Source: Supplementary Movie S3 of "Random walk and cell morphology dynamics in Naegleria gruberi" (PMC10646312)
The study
The authors film single Naegleria gruberi amoebae (strain NEG-M, grown without bacteria) crawling with no directional cue on uncoated glass in liquid growth medium at 30°C, and quantify how the cells move and change shape.

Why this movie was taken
It is one of several example cells used to describe cell shape alongside cell movement. The cell is untreated and unlabelled. Imaging is phase contrast with a 40x objective, in which hyaline (clear) protrusions look dark. An automated stage recentred the cell between images. The grey square is the camera field; it appears to be placed on the black background according to stage position, as the paper states for Movie S1, so shifts of the square reflect stage moves. One image per second; printed clock from -15 to 84 s. Scale bar 20 µm.

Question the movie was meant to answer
How do the cell's outline and protrusions change over time, and how does this relate to the direction in which the cell moves?

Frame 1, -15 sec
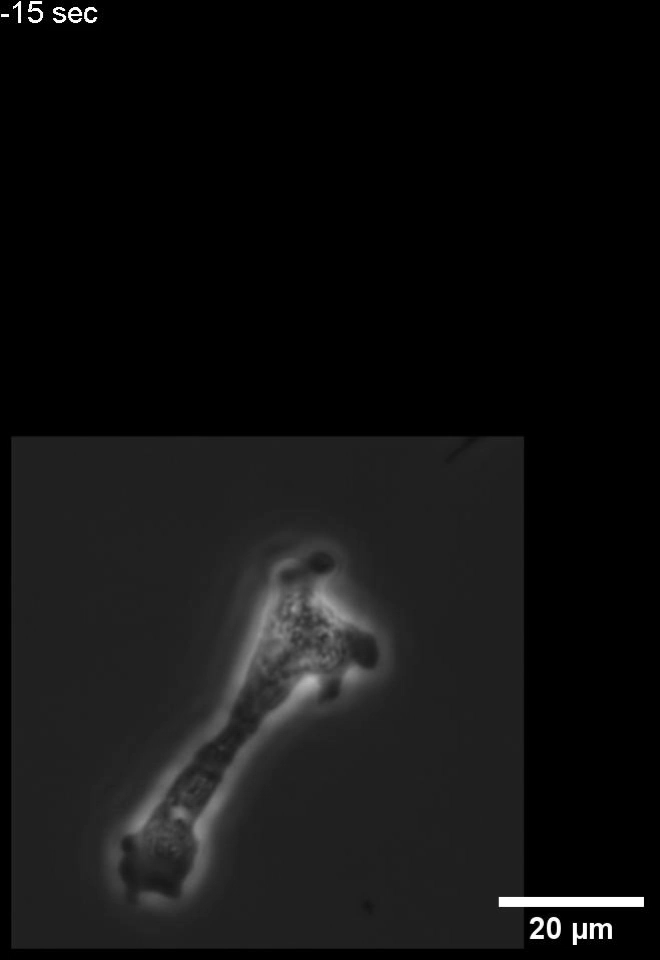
Naegleria gruberi is a free-living amoeba that crawls by pushing out clear, organelle-free pseudopods, while granular cytoplasm, carrying the nucleus, vacuoles and mitochondria, flows in behind. Other work shows that interphase amoebae lack cytoplasmic microtubules, so the actin cortex must do most of the shaping. Arp2/3-nucleated actin networks, and probably myosin-driven pressure, extend the front, while contraction and release of adhesions retract the rear. With no external cue here, the cell has to choose a direction internally, and the movie asks how its protrusions and outline relate to that choice.

The cell is strongly stretched, roughly 50 µm from end to end, with two broad ends joined by a neck only about 5 µm wide. One end holds much of the granular cytoplasm and bears separate hyaline lobes, dark in phase contrast, at its tip and along one flank. The opposite end is also widened, with a dark, knobbly margin. The cell therefore seems to lack a single dominant front. Two ends may be pulling against each other, or one may be a rear still stuck to the glass; a late stage of division is less likely but possible. A single frame cannot show which lobes are growing, so the direction of travel is still open.

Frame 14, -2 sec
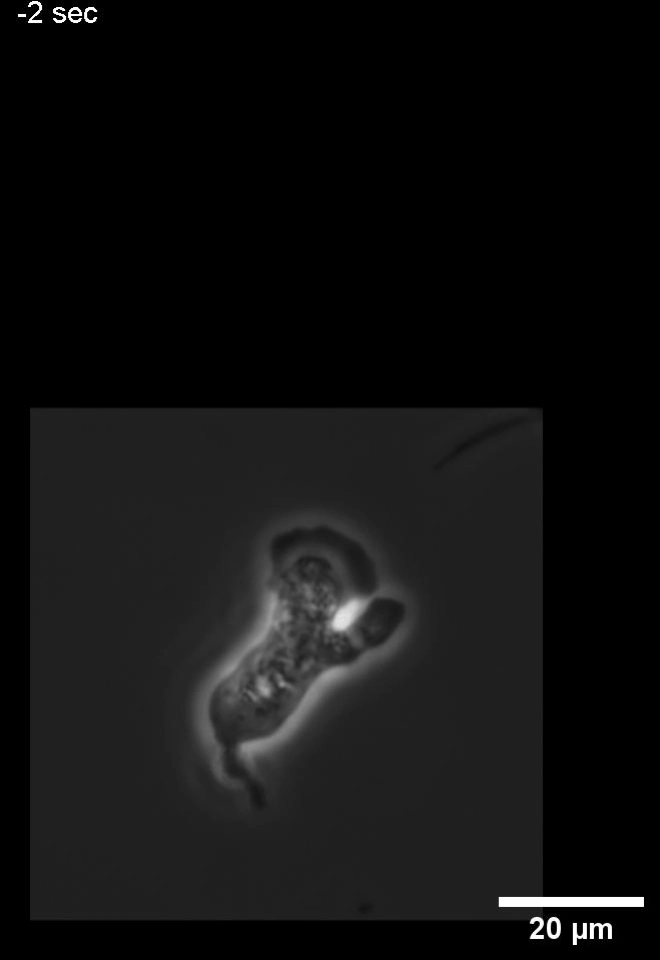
The cell has resolved its two-ended shape: the narrow end was a rear still attached to the glass, and the cell is now pulling it in. Over 13 s the rear shrinks from a broad knob to a thin, bent tail, and its tip moves about 20 µm toward the body while the front edge gains only about 4 µm, so the cell shortens. Cytoplasm from the rear fills the neck, which swells and briefly bears a clear side bulge before smoothing into a rounded granular body. This suggests rear contraction squeezing cytoplasm forward as adhesions let go, although elastic recoil of the stretched cell could contribute. Division now looks unlikely, since the two ends merge.

At the front, the small tip lobe spreads into a broad hyaline crescent, probably by actin assembly. The flank lobe also lengthens, while a smaller neighbour is resorbed. Two pseudopods therefore remain, separated by a cleft, and the heading within this front half is not yet settled.

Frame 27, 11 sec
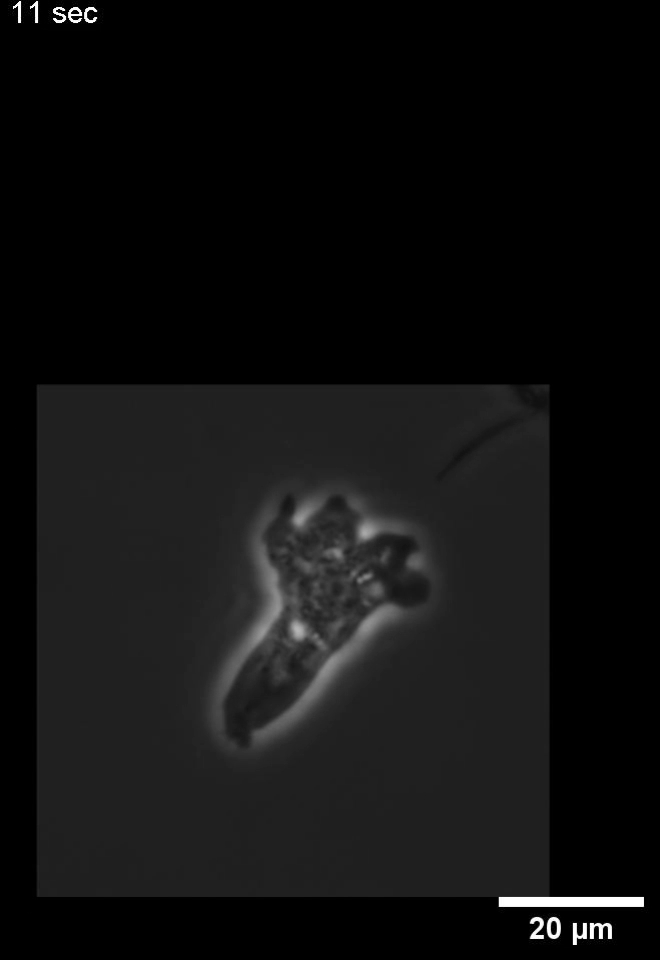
The amoeba first merges its two competing pseudopods into one front, then breaks that front up again, and the leading activity shifts toward the flank. Within about 4 s the cleft closes, leaving a continuous scalloped hyaline margin. The cytoplasm probably fills in at the base as the lobes spread, though lobes folding together and trapping medium is possible. Granular cytoplasm then enters the former clear crescent, whose tip slows and narrows into short projections, as if actin-driven extension there has weakened. The flank side instead pushes out two thick hyaline lobes with a notch between them, and still gains ground late.

The rear takes up most of its thin tail in the first few seconds, then creeps as a short knob. Meanwhile a vacuole moves roughly 10 µm forward, mostly after that fast phase, and the rear is left poorer in granules. The contents therefore stream faster than the rear edge moves, consistent with contraction pressing them forward, although pressure is not measured here.

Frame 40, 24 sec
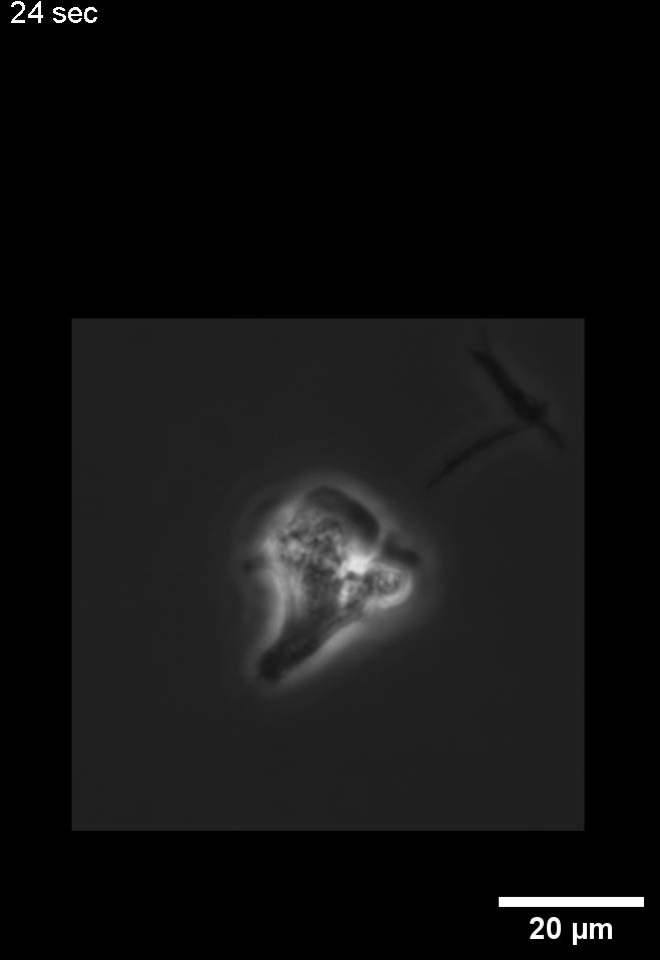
The amoeba stalls, gives up most of its existing protrusions, then starts a new front at the tip. Until about 17 s the clear lobes at tip and flank shrink to thin fingers or small stubs, so the flank's lead was temporary. The rear keeps creeping in, about 9 µm over 13 s, while the farthest front edge gains only a micrometre or so. The cell shortens and its phase halo brightens, which suggests that the body is rounding up and thickening, perhaps lifting partly off the glass.

From about 20 s a smooth lobe swells at the tip, becoming by 24 s a broad hyaline cap beside the flank. Its smooth, rounded outline resembles a bleb: in other N. gruberi cells on glass, rounded fronts lacked actin polymer when fixed, whereas wrinkled fronts stained strongly for it (PMC13598255). Rear contraction would then supply the pressure, but actin is unlabelled here, so a smooth actin-driven lobe remains possible. Granular cytoplasm meanwhile fills a rounded flank lobe beside a dark finger that remains. The heading is tilting back toward the tip but is not yet secured.

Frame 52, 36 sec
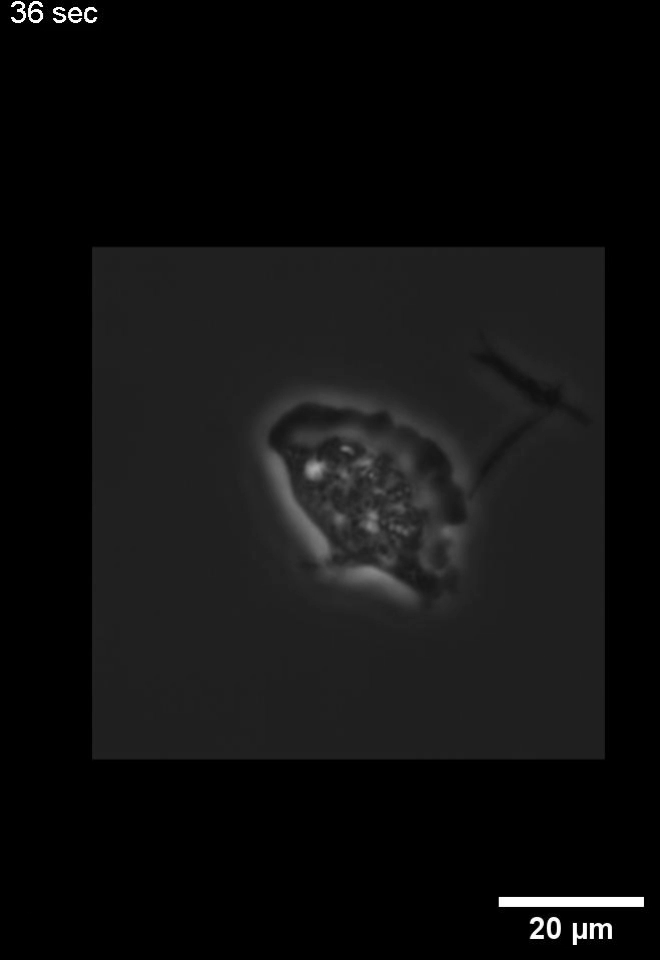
The amoeba now commits to a direction: the new cap widens into a single front, and the rear follows it. The front edge advances about 11 µm in 12 s, fairly steadily. The smooth cap briefly splits into lobes near 30 s, then becomes a scalloped hyaline margin spanning roughly half the outline. Such a broad, persistent margin favours sustained actin assembly over a single bleb, though blebbing could have started it.

The tail moves in fastest before about 30 s, leaving a concave rear edge between its stub and the flank corner, where the old finger had been. Those corners are probably the last adhesions, with cortical tension pulling the edge inward between them. The rounded flank lobe merges into the body, and the weaker halo suggests that the cell is flattening again.

The cell heads away from the old tail, broad across its path rather than elongated along it. From about 32 s the front seems to push aside a loose fibre, consistent with protrusive force.

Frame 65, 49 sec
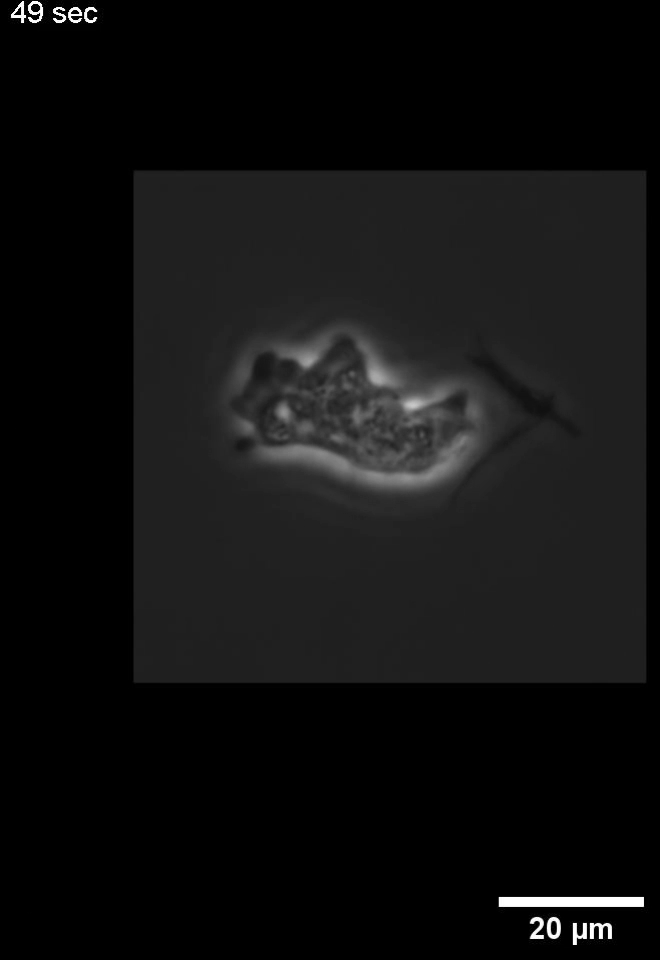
The amoeba keeps travelling away from its old rear, but its single front soon breaks up. From about 37 s a notch interrupts the middle of the hyaline margin, and by 41–43 s it has opened into a cleft between two protrusive zones. Actin assembly has probably faded locally there, perhaps while neighbouring lobes compete for actin or membrane. The lobe nearer the fibre rises, then narrows to a pointed horn by 49 s. Contact with the fibre might hinder it, but the cleft opens away from that contact. The cell bends the fibre's arm most at about 36–42 s, and the arm springs most of the way back by 48 s as the flank withdraws, so the cell had been pressing on it. The other zone advances about 8 µm in 13 s, then splits again, with granular cytoplasm entering its leading peak.

The trailing flank corner withdraws about 16 µm, fastest between 38 and 43 s, and its last projection disappears by 47 s. The concave rear becomes a smooth, gently curved edge, consistent with released adhesions and cortical contraction. Because the rear outruns the front, the cell shortens along its path while staying about 33 µm wide; its brighter halo suggests thickening.

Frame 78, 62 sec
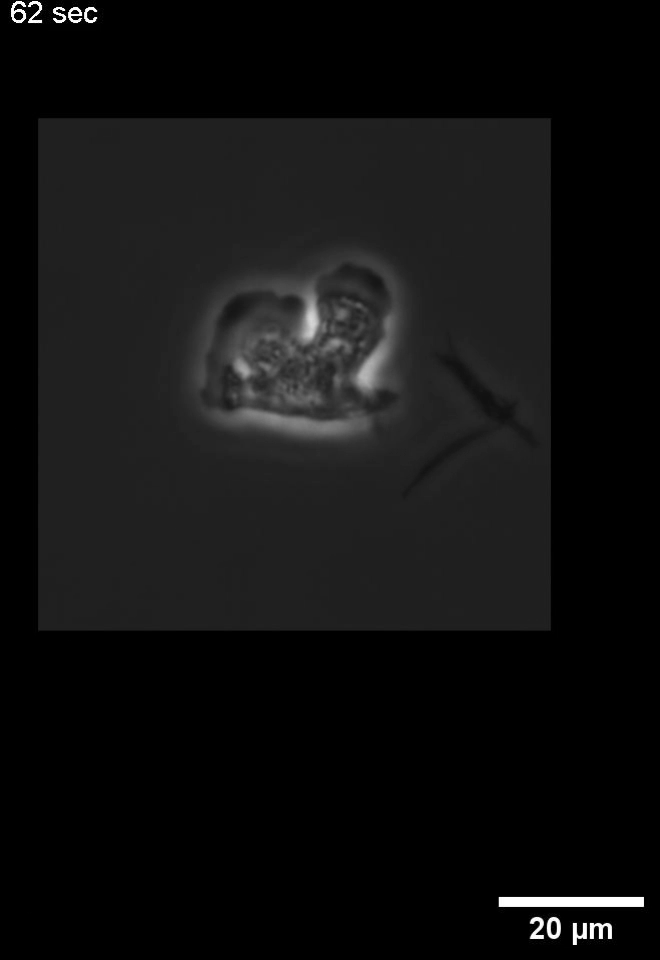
The amoeba turns its fibre-side end into a tail and keeps moving forward on two rival fronts, as the gap to the fibre opens. The peak that had already taken in granules first narrows, then swells a rounded hyaline knob, fastest at about 53–55 s. It becomes a thick column with granules streaming in behind a broad clear cap, and its tip gains about 10 µm in 13 s. The knob may have begun as a bleb, with actin assembly then sustaining the spread. At the far side, several small lobes give way from about 58 s to one wide hyaline margin, leaving a deep cleft beside the column.

Meanwhile the horn stops leading. The fibre-side end withdraws roughly 11 µm, briefly leaving strands with dark tips, probably retraction fibres held by the last adhesions; by 62 s a stub remains. The fibre itself shifts about 5 µm the same way, either dragged by the cell or through stage error, so part of the cell's apparent sideways veer may not be steering. The rear edge advances about 4–7 µm, less than the column, while the cell narrows from about 34 to 27 µm across. Retraction at that end probably supplies cytoplasm to the surviving fronts.

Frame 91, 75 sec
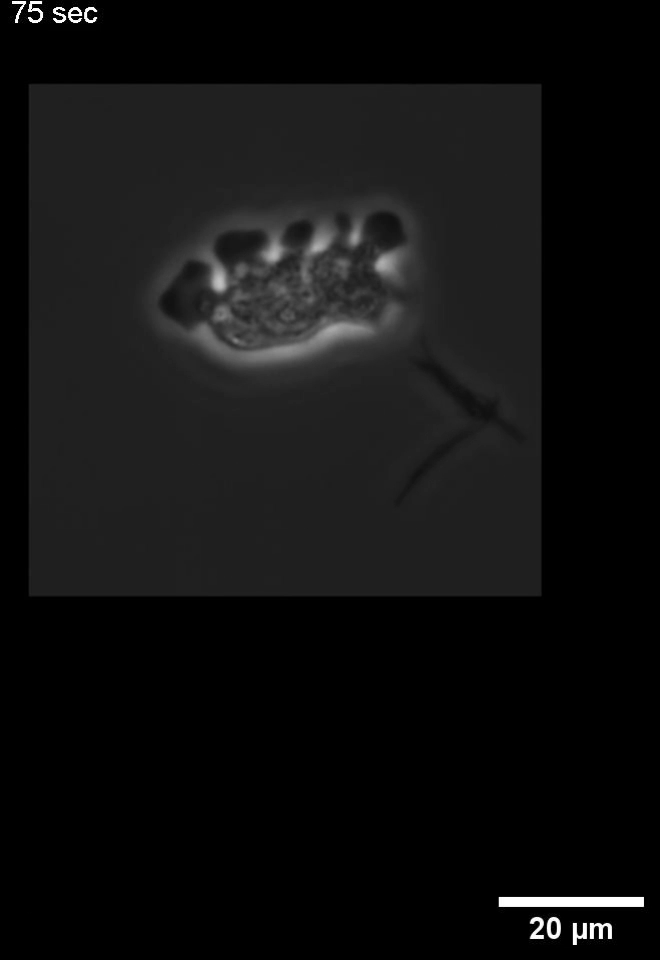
The amoeba fuses its two rival fronts, then breaks the joined margin into separate lobes while the rear keeps following. Both hyaline margins spread sideways and by about 66 s meet across the cleft's mouth, enclosing a bright slit that shrinks to a spot by 72 s and a faint streak by 75 s. The lobes have probably trapped medium, which was squeezed out or perhaps engulfed; uptake cannot be confirmed here.

From about 67 s the margin becomes scalloped, and by 75 s it is a row of four separate knobs as granular cytoplasm fills between and behind them. Actin assembly probably persists only in patches; the knobs' darker contrast suggests thickening. The front gains about 7 µm. The rear gains about 9 µm, fastest after 71 s as the far rear corner retracts, consistent with adhesion release and contraction.

Near the fibre, the old stub disappears and a new side lobe swells, then withdraws after 71 s. The opposite end extends a growing lobe, so the cell widens to about 34 µm across its path, with no single lobe yet dominant.

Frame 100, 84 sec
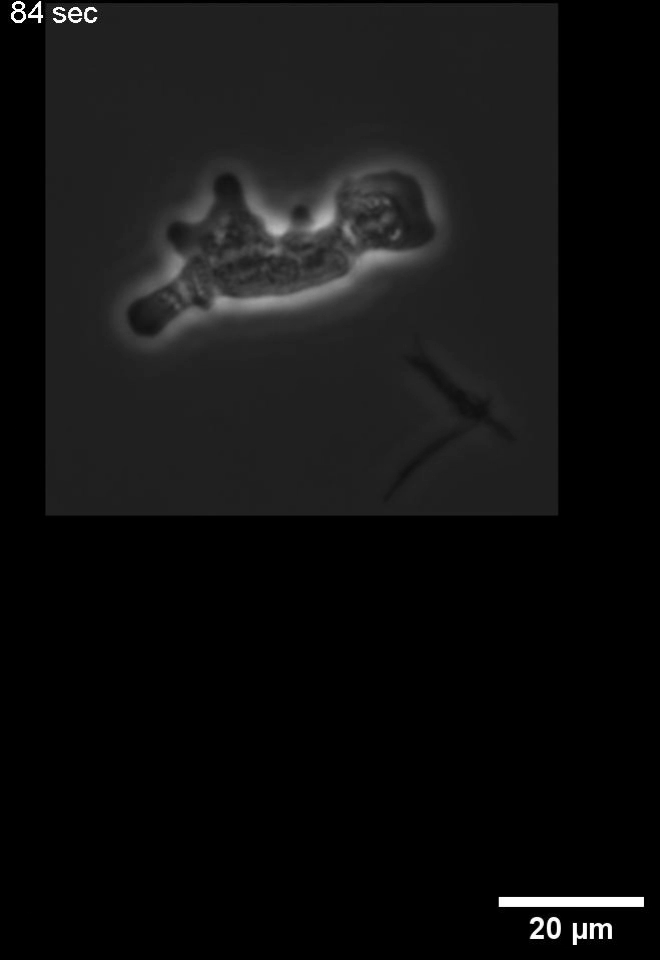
The amoeba sheds its row of rival knobs and puts its effort into opposite ends, so it stretches from about 35 to 44 µm and again lacks a single front. On the fibre side, the corner knob takes in granular cytoplasm from about 77 s and spreads by 81–84 s into a broad lobe with a clear rim. The middle knobs shrink or vanish, suggesting that their actin assembly has faded or lost out to the stronger lobes.

The opposite end's lobe first breaks into points; one becomes a thick, clear-tipped column. Its tip gains about 3 µm by 79 s but only about 2 µm more by 84 s, so the column's late lengthening comes largely from the body moving away from it. The tip now lies level with or behind the rear edge, so this end could become a tail rather than a front. Its neighbours merge into a granular peak with a finger and a stub. The bright slit at the column's base, probably medium between folds, fades.

The rear still advances about 7 µm, smooth and nearly straight, and the central body thins, consistent with contraction feeding both ends. The overall path has followed the changing balance between protrusions rather than one lasting pseudopod; which end wins next is unresolved.

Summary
Naegleria crawls by extending hyaline pseudopods, probably through actin assembly and cortical pressure, while granular cytoplasm streams in behind. Rear contraction and adhesion release complete the cycle. At -15 s the amoeba is stretched to about 50 µm, its rear still attached. The rear then pulls in, and by 11 s the front carries several competing lobes. The cell is slowest around 5–15 s, begins a new cap at about 20 s, and by 36 s has one broad hyaline front and a concave rear. That front is notched from 37 s and split by 43 s. The fibre-side end becomes a tail, and by 62 s two pseudopods lead. They fuse by about 66 s, break into knobs by 75 s, and give way to opposed lobes by 84 s, with the cell about 44 µm across. The body travels about 64 µm net along a path of about 77 µm, keeping a general heading. Between 24–36 s and 49–62 s its heading turns by about 65° in the stage-reconstructed field, but only about 40° relative to a fibre that itself shifts. Actin, myosin and adhesions were not labelled, so their roles here are inferred.

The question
The movie answers this partly. Hyaline lobes appear, split, fuse or vanish about every 10–20 s, yet the body keeps moving in the same general direction. Movement tends to follow the side bearing most of the hyaline margin, opposite a smooth or retracting rear, clearest at 36 and 62 s; by a rough measure the clear cytoplasm lies on the forward side about 70% of the time. Single lobes predict direction poorly: the flank lobes at 11 s and the horn at 49 s were lost. Elongation does not reliably show heading either: the cell mostly travels within about 20° of its long axis until 25 s, but at 30–90° to it afterwards. One cell over 99 s cannot establish how general this is, and the last contest is unresolved.

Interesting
First, the amoeba turns from a fibre after touching it at about 30–49 s. It bends the fibre's arm by roughly 25–40°, and the arm largely springs back. Contact could inhibit protrusion, but the cleft opened elsewhere, and another cell in the study also turned on apparently clear glass, so coincidence is plausible; confidence is low. From about 49 s the fibre also shifts the way the cell goes, so it may be dragged or the stage position may be off. Fixed micropillars, compared with turns in empty areas, would test this.

Second, fusing pseudopods enclose a bright slit at about 66 s that shrinks to a faint streak by 75 s; an earlier cleft closed similarly near 1 s. The closure is fairly certain; whether medium was expelled or engulfed, as in macropinocytosis, is not. Fluorescent dextran with confocal imaging would decide.

Third, some protrusions swell as smooth, rounded knobs (about 20 and 53 s) and later become broad, granule-backed fronts. This could be a bleb that actin assembly then stabilises; confidence is moderate, since other N. gruberi cells on glass form blebs that then extend into lamellar protrusions (PMC13598255). That study reports that actin cannot yet be imaged live in Naegleria, so fixing and staining the same cell during the transition is the practical test; Arp2/3 or myosin inhibitors could separate initiation from spreading.

